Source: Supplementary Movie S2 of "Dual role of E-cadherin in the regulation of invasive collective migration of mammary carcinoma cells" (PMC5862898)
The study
The authors film cultured epithelial and cancer cell lines to compare how they migrate and how neighbouring cells interact while moving. The main line is 4T1, a highly metastatic mouse mammary carcinoma line.

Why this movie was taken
It follows 4T1 cells from the start of culture, whereas most of the other 2D movies begin about 24 h after seeding. Cells were seeded sparsely on a tissue culture dish coated with 10 µg/ml fibronectin and imaged immediately. No drug or knockdown is mentioned for this movie. It is a single phase-contrast panel (10x/0.3NA objective) with no fluorescent marker; grey levels reflect optical contrast, not a specific protein. One frame every 5 min, 289 frames; the printed clock runs from 0 to 1440 min (24 h). Scale bar 10 µm.

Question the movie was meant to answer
How do sparsely seeded 4T1 cells behave during the first day after plating, and how does their arrangement relative to one another come about?

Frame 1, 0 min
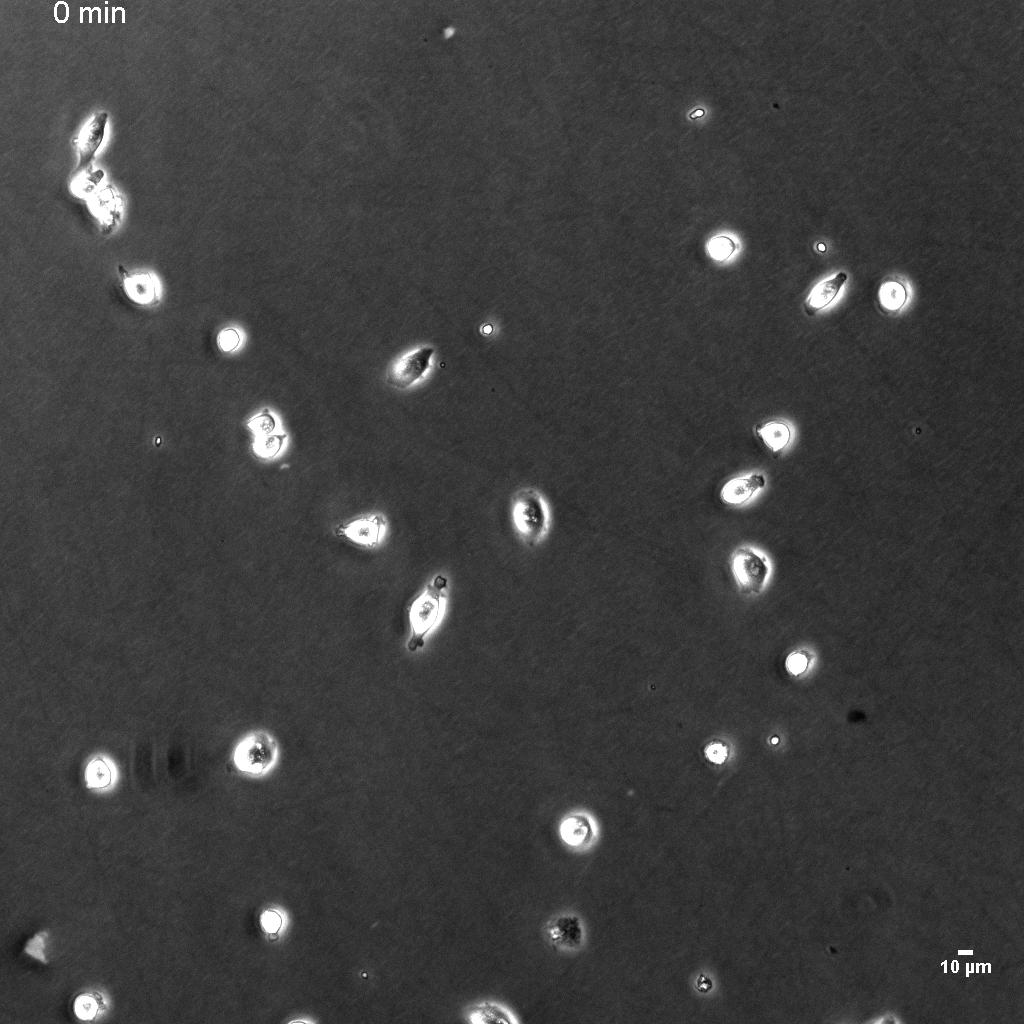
4T1 cells are mouse mammary carcinoma cells that in other studies keep E-cadherin and other epithelial traits yet metastasise readily, so they can both crawl alone and adhere to one another. On fibronectin, integrins such as α5β1 normally bind the matrix and link it to actin. Rac- and Arp2/3-driven protrusion then flattens the cell, and actomyosin contraction lets it crawl. The experiment asks what these motile cells do when they start out apart: whether they stay dispersed, meet by chance and stick, follow one another, or build groups by dividing in place.

The cells are now at the earliest stage of attachment. Many are still round and thick, which makes them strongly refractile in phase contrast. Others have begun to spread unevenly: some are oval and flatter, and several have put out one or two short, blunt protrusions, the first hint of an axis but not yet evidence of movement. Most of the two dozen or so cells sit alone, several cell diameters from their neighbours. The exceptions are one touching pair and a small cluster near the field's edge, which may be incompletely dissociated cells, recent sisters or chance neighbours. A dark, granular body is probably a dying cell, and the tiny refractile particles are probably debris.

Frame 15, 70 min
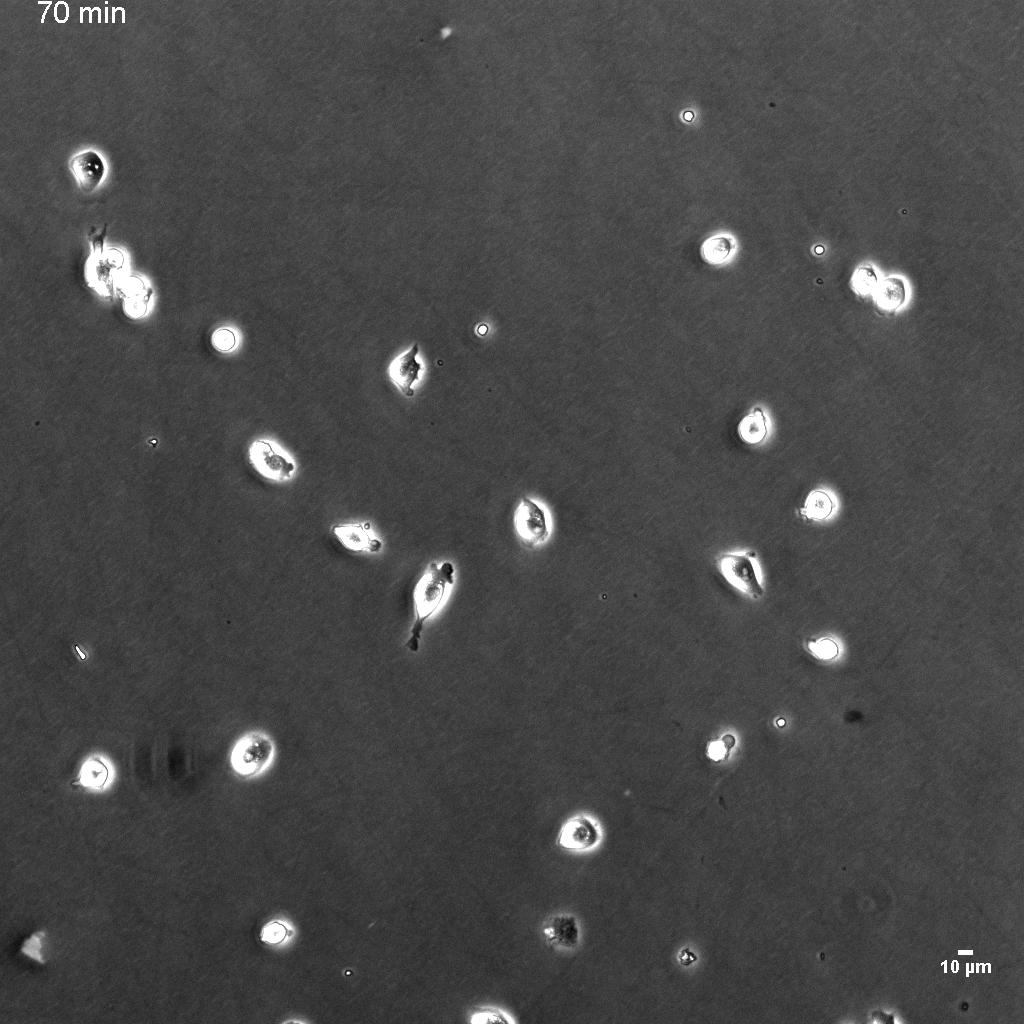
The cells have begun to crawl, and groups are starting to form by both encounter and division. An elongated cell closes the short gap to its round neighbour, touches it by about 45 min and stays attached, as expected if cadherin contacts hold, though no junction is visible here. Contact is not always lasting: two other cells come close, perhaps touching, at 35–45 min, then separate. One member of the original cluster sends out thin processes in several directions, keeps a thin link to its partners, then detaches and shortens, probably because traction overcame a weak adhesion.

The rest of that cluster moves toward a single cell that rounds up and by 60 min has become two equal, bright lobes, most likely cytokinesis. By 70 min the cluster touches these daughters. The original touching pair has compacted into one oval outline, suggesting tighter adhesion or overlap. Most cells remain thick and poorly spread, so crawling does not wait for full flattening.

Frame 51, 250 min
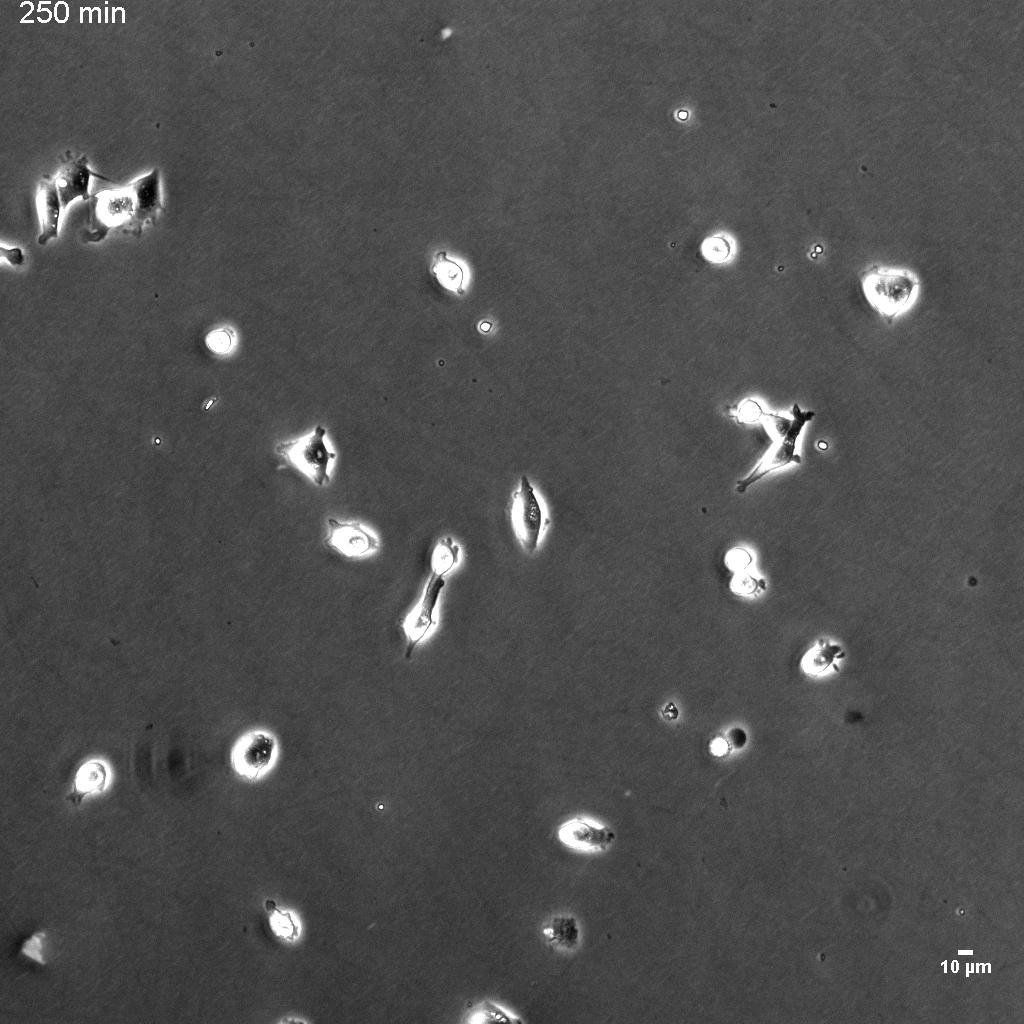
Division now adds to the groups as much as encounter does, and the sisters stay together. Three single cells round up and become two lobes: the elongated central cell by 170–190 min, one on the far side of the field by 190 min, and its nearby neighbour by 220 min. This fits mitotic rounding followed by cytokinesis. The central sisters respread in opposite directions yet remain joined, so polarising to crawl does not automatically separate them.

Encounter adds to one of these pairs. A cell that had come close to the last divider leaves it and reaches the other by 190 min, making a trio. The original cluster is reunited with the member that had detached from it: that cell flattens and the two meet by about 100 min. Another cell, probably one of the daughters born at 60 min, is left trailing on a thin tether but rejoins by 160 min. These cells then flatten, elongate and rearrange while staying loosely linked, probably by cadherin contacts. The pair that met at 45 min merges into one outline. Several singles barely move, while one crawls roughly 70 µm without finding a partner.

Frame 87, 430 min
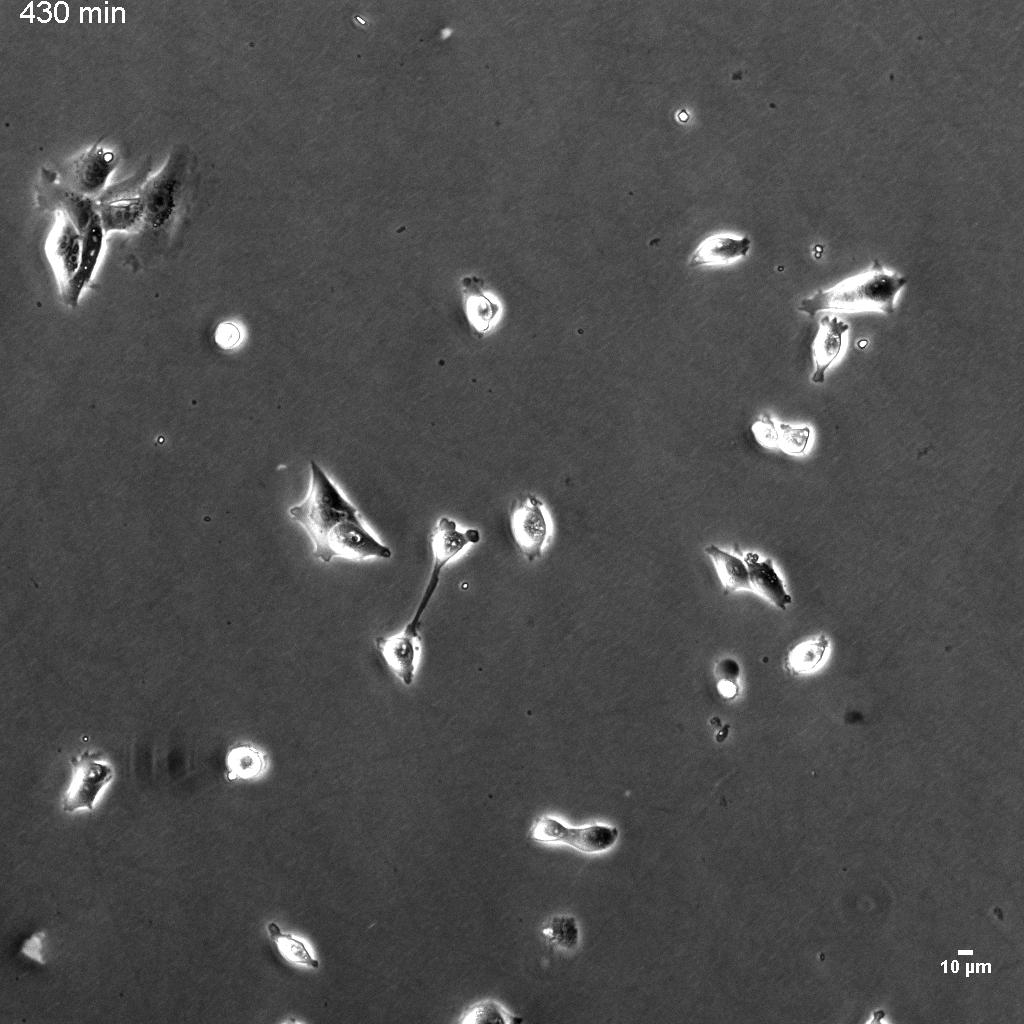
Groups now gain and lose members, so contact or shared birth does not fix a partnership. In the trio formed earlier, one cell pulls free by 325 min, elongates and crawls to the large body formed by the merged upper pair, lying against or very close to it by 430 min, while the two it left stay joined. Whether the leaver is a sister or the newcomer is unclear. The central sisters crawl apart until only a strand roughly 50 µm long links them, probably a stretched adhesion or retraction fibre, though a persistent cytokinetic bridge is possible.

Joining continues too. The compacted original pair, now outlined as a single cell, meets its neighbour by about 340 min and they flatten together. The large cluster takes in a cell from the field's edge while its members spread into thin lamellae and rearrange. Two more singles probably divide: one near the field's edge rounds by 270 min and has two lobes by 285 min, and another rounds by 335–340 min and has two lobes by 355–370 min. Both sets of presumed daughters stay connected. Spreading has improved in many cells, probably through maturing integrin adhesions, yet several singles scarcely travel.

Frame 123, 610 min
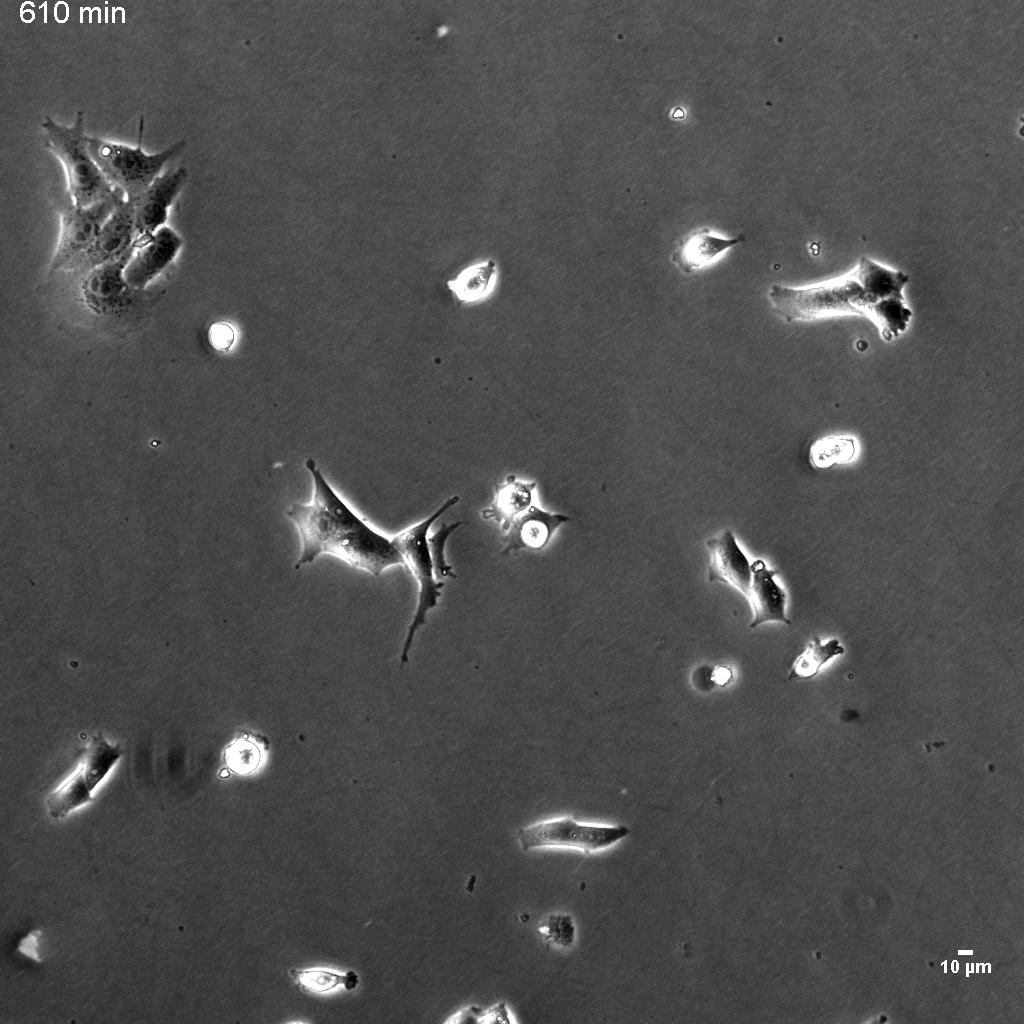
Separation proves reversible, and division keeps enlarging the groups. The central sisters, last seen linked by a long strand, come back together: the trailing one elongates along the strand by 460 min and both are compact side by side by 505–520 min. A tether under actomyosin tension could pull or guide a cell back, though chance crawling remains possible. The neighbouring flattened pair meanwhile stretches toward them and makes contact by about 545 min.

A single beside the sisters rounds up by 500 min, becomes two lobes by 525 min and briefly abuts them around 575 min, joining several lineages into a chain. By 590–610 min the chain has split: thin, branched cells stay on the flattened pair while a rounder group has separated. Which sister went where is uncertain.

The large body met by the trio's leaver rounds from about 460 min and the leaver rounds beside it by 480 min. Two round bodies become three by 500 min and about four by 510 min, so one or both probably divide, and at least three joined cells respread. Another single near the right-hand pairs rounds and splits by 530 min. The largest cluster flattens into a closely packed sheet, suggesting firmer cell-cell adhesion, while two isolated cells stay round and almost stationary.

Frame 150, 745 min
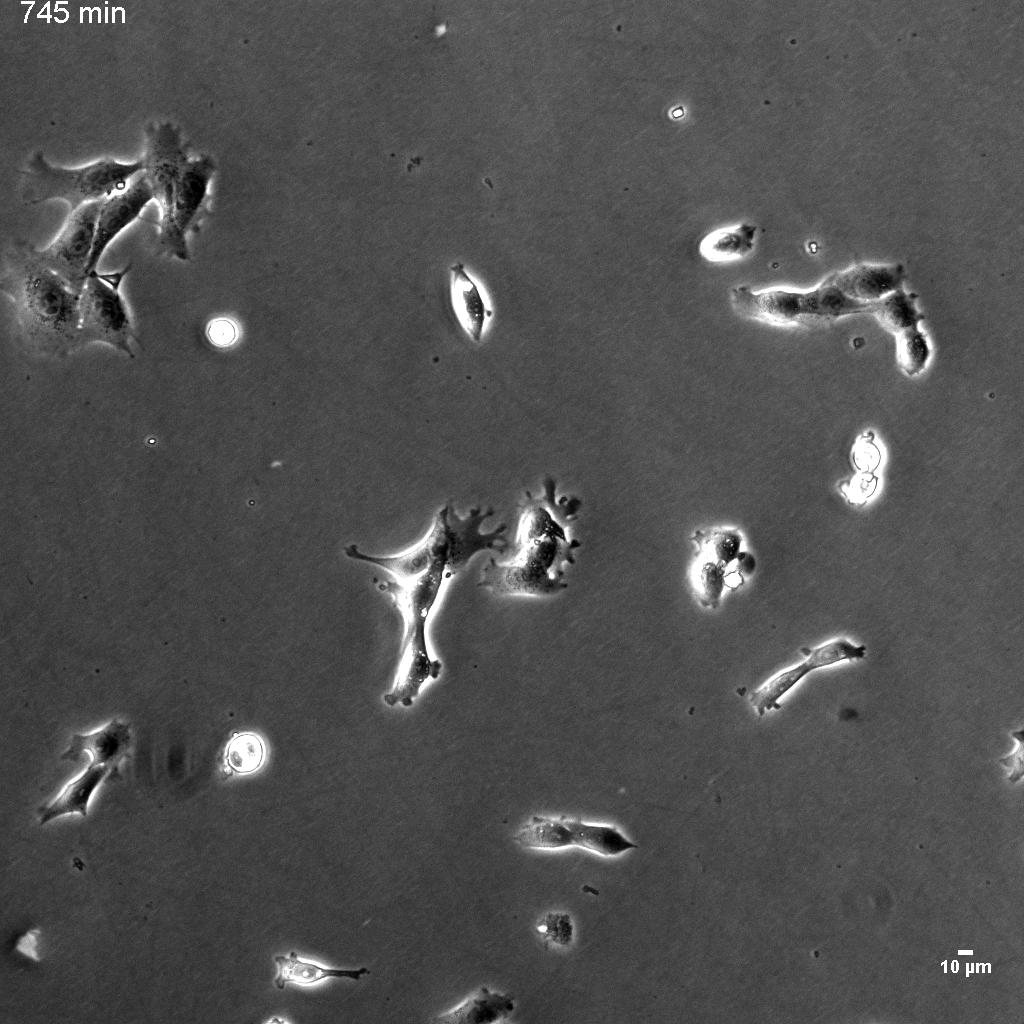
The groups now behave as dynamic assemblies: cells stay together while changing partners and positions. The rounder central group flattens into three cells side by side by 635–655 min. By about 675 min it meets a broad protrusion from the branched chain it had left and stays close to it for about an hour, but a narrow gap separates them at 745 min, so this reunion is unstable.

The large sheet loosens, its members stretching and opening gaps while narrow contacts remain. The compaction noted earlier was therefore temporary, and its junctions are probably being remodelled as crawling cells pull on one another. The right-hand trio lengthens into a bent chain of perhaps four or five cells, though overlap makes the count uncertain.

The upper single rounds up by 625 min and is deeply furrowed into two lobes at 645–655 min. The furrow then fades from 660 min and a single spindle outline remains by 695 min. This looks like failed cytokinesis, which would leave one cell with two nuclei, although daughters lying tightly together are possible. A small round body with a dark bleb reaches the spread sisters on the right by 685 min and stays there, perhaps a dying cell being dragged. Two isolated cells remain round and stationary.

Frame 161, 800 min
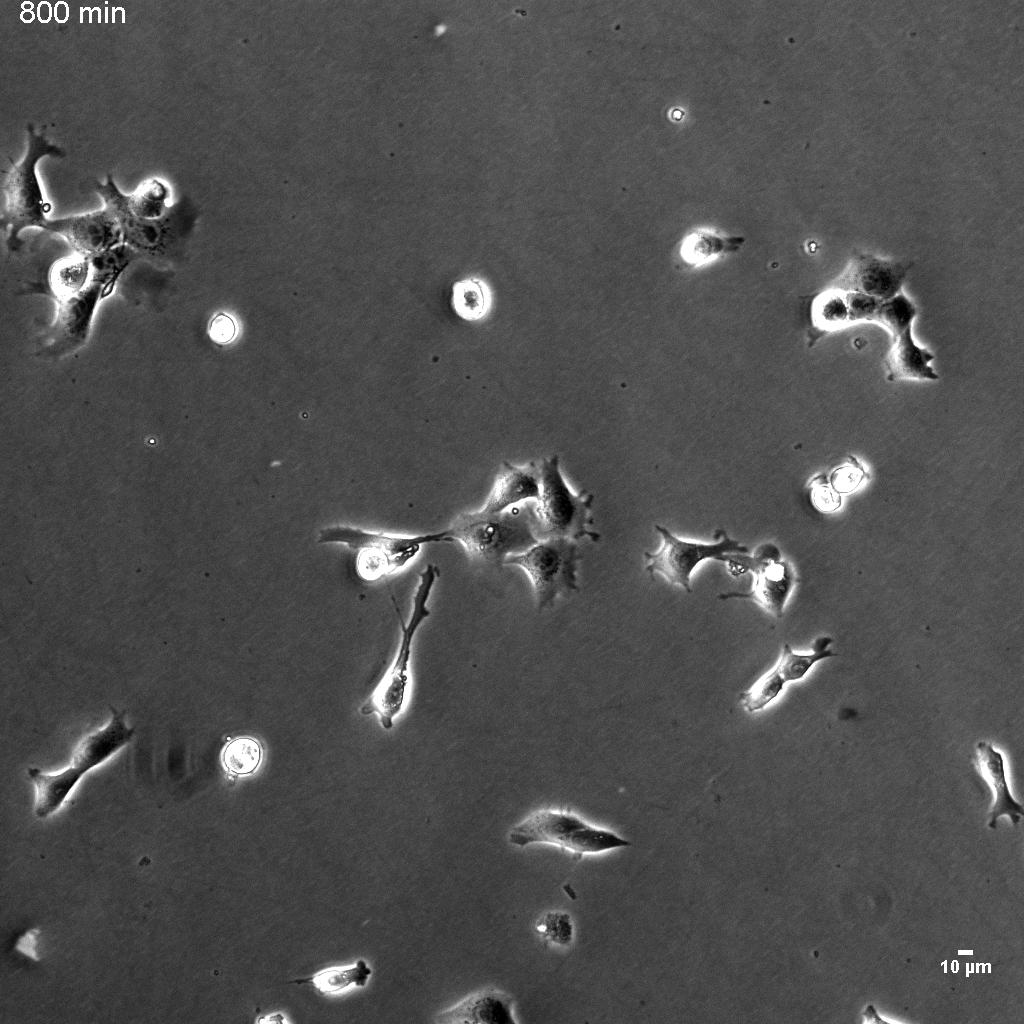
The cells trade partners again, and the central reunion, which had broken at 745 min, now becomes an exchange of members. By 755 min the chain's broad protrusion reaches the rounder group, and by 780–790 min its cell has joined them in a ring of four flattened cells around a gap. The same advance probably strains its old contacts: the lowest cell is drawn out to a thread by 765 min and is free or nearly so at 800 min, while an elongated cell still trails on a narrow process.

Similar pulling stretches the compact group to the right until its cells are linked only by thin strands. The pair below it separates at 755 min but is touching again by 770–780 min, consistent with tethered recoil or renewed crawling.

Cells also divide without leaving their groups. At the edge of the large sheet one cell rounds by 770 min and becomes two bodies by 785 min, which begin to flatten among their neighbours. Others in the same sheet, the right-hand chain and the central chain are round but still attached at 800 min, probably in mitosis. The upper spindle cell also rounds into one body, which favours a regressed furrow, and so probably a binucleate cell, over two daughters.

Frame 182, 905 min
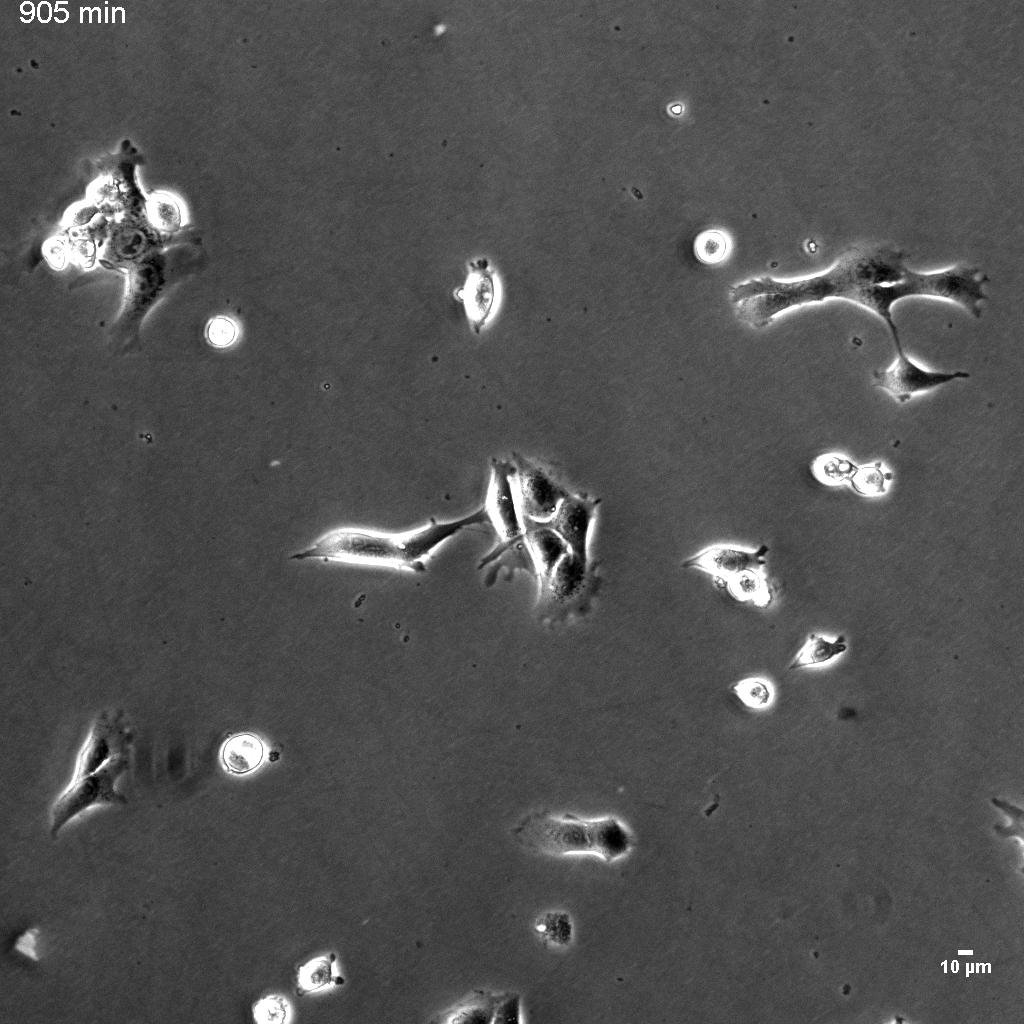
The central cells reunite again, which weakens the idea that the lowest cell had left for good. Between 805 and 835 min its body races roughly 75 µm up its own leading process, trailing a long tail. This suggests that the tip gripped the matrix or a neighbour while actomyosin contraction hauled the body forward. It touches the trailing cell by 845 min, and by 870 min a fifth cell, probably this returner, has attached to the ring, whose members close up and rearrange. The central chain's round cell meanwhile becomes lobed at 805–810 min, possibly dividing, then stretches out and stays linked by a narrow process.

Division enlarges the other groups. The right-hand chain's round cell shows two lobes by 810–820 min, then respreads within the group. The chain stretches beyond 150 µm, one member hanging on a thin strand. In the large sheet one round cell cleaves at about 835 min, and two more round and cleave at about 895–900 min, so its paired bright bodies are probably new daughters.

The cells beside the right-hand cluster part and meet repeatedly, and the cluster itself shortens after stretching. The upper single elongates again without visible cleavage, whereas a different single, near the right-hand chain, is fully round by 895–905 min, probably entering mitosis.

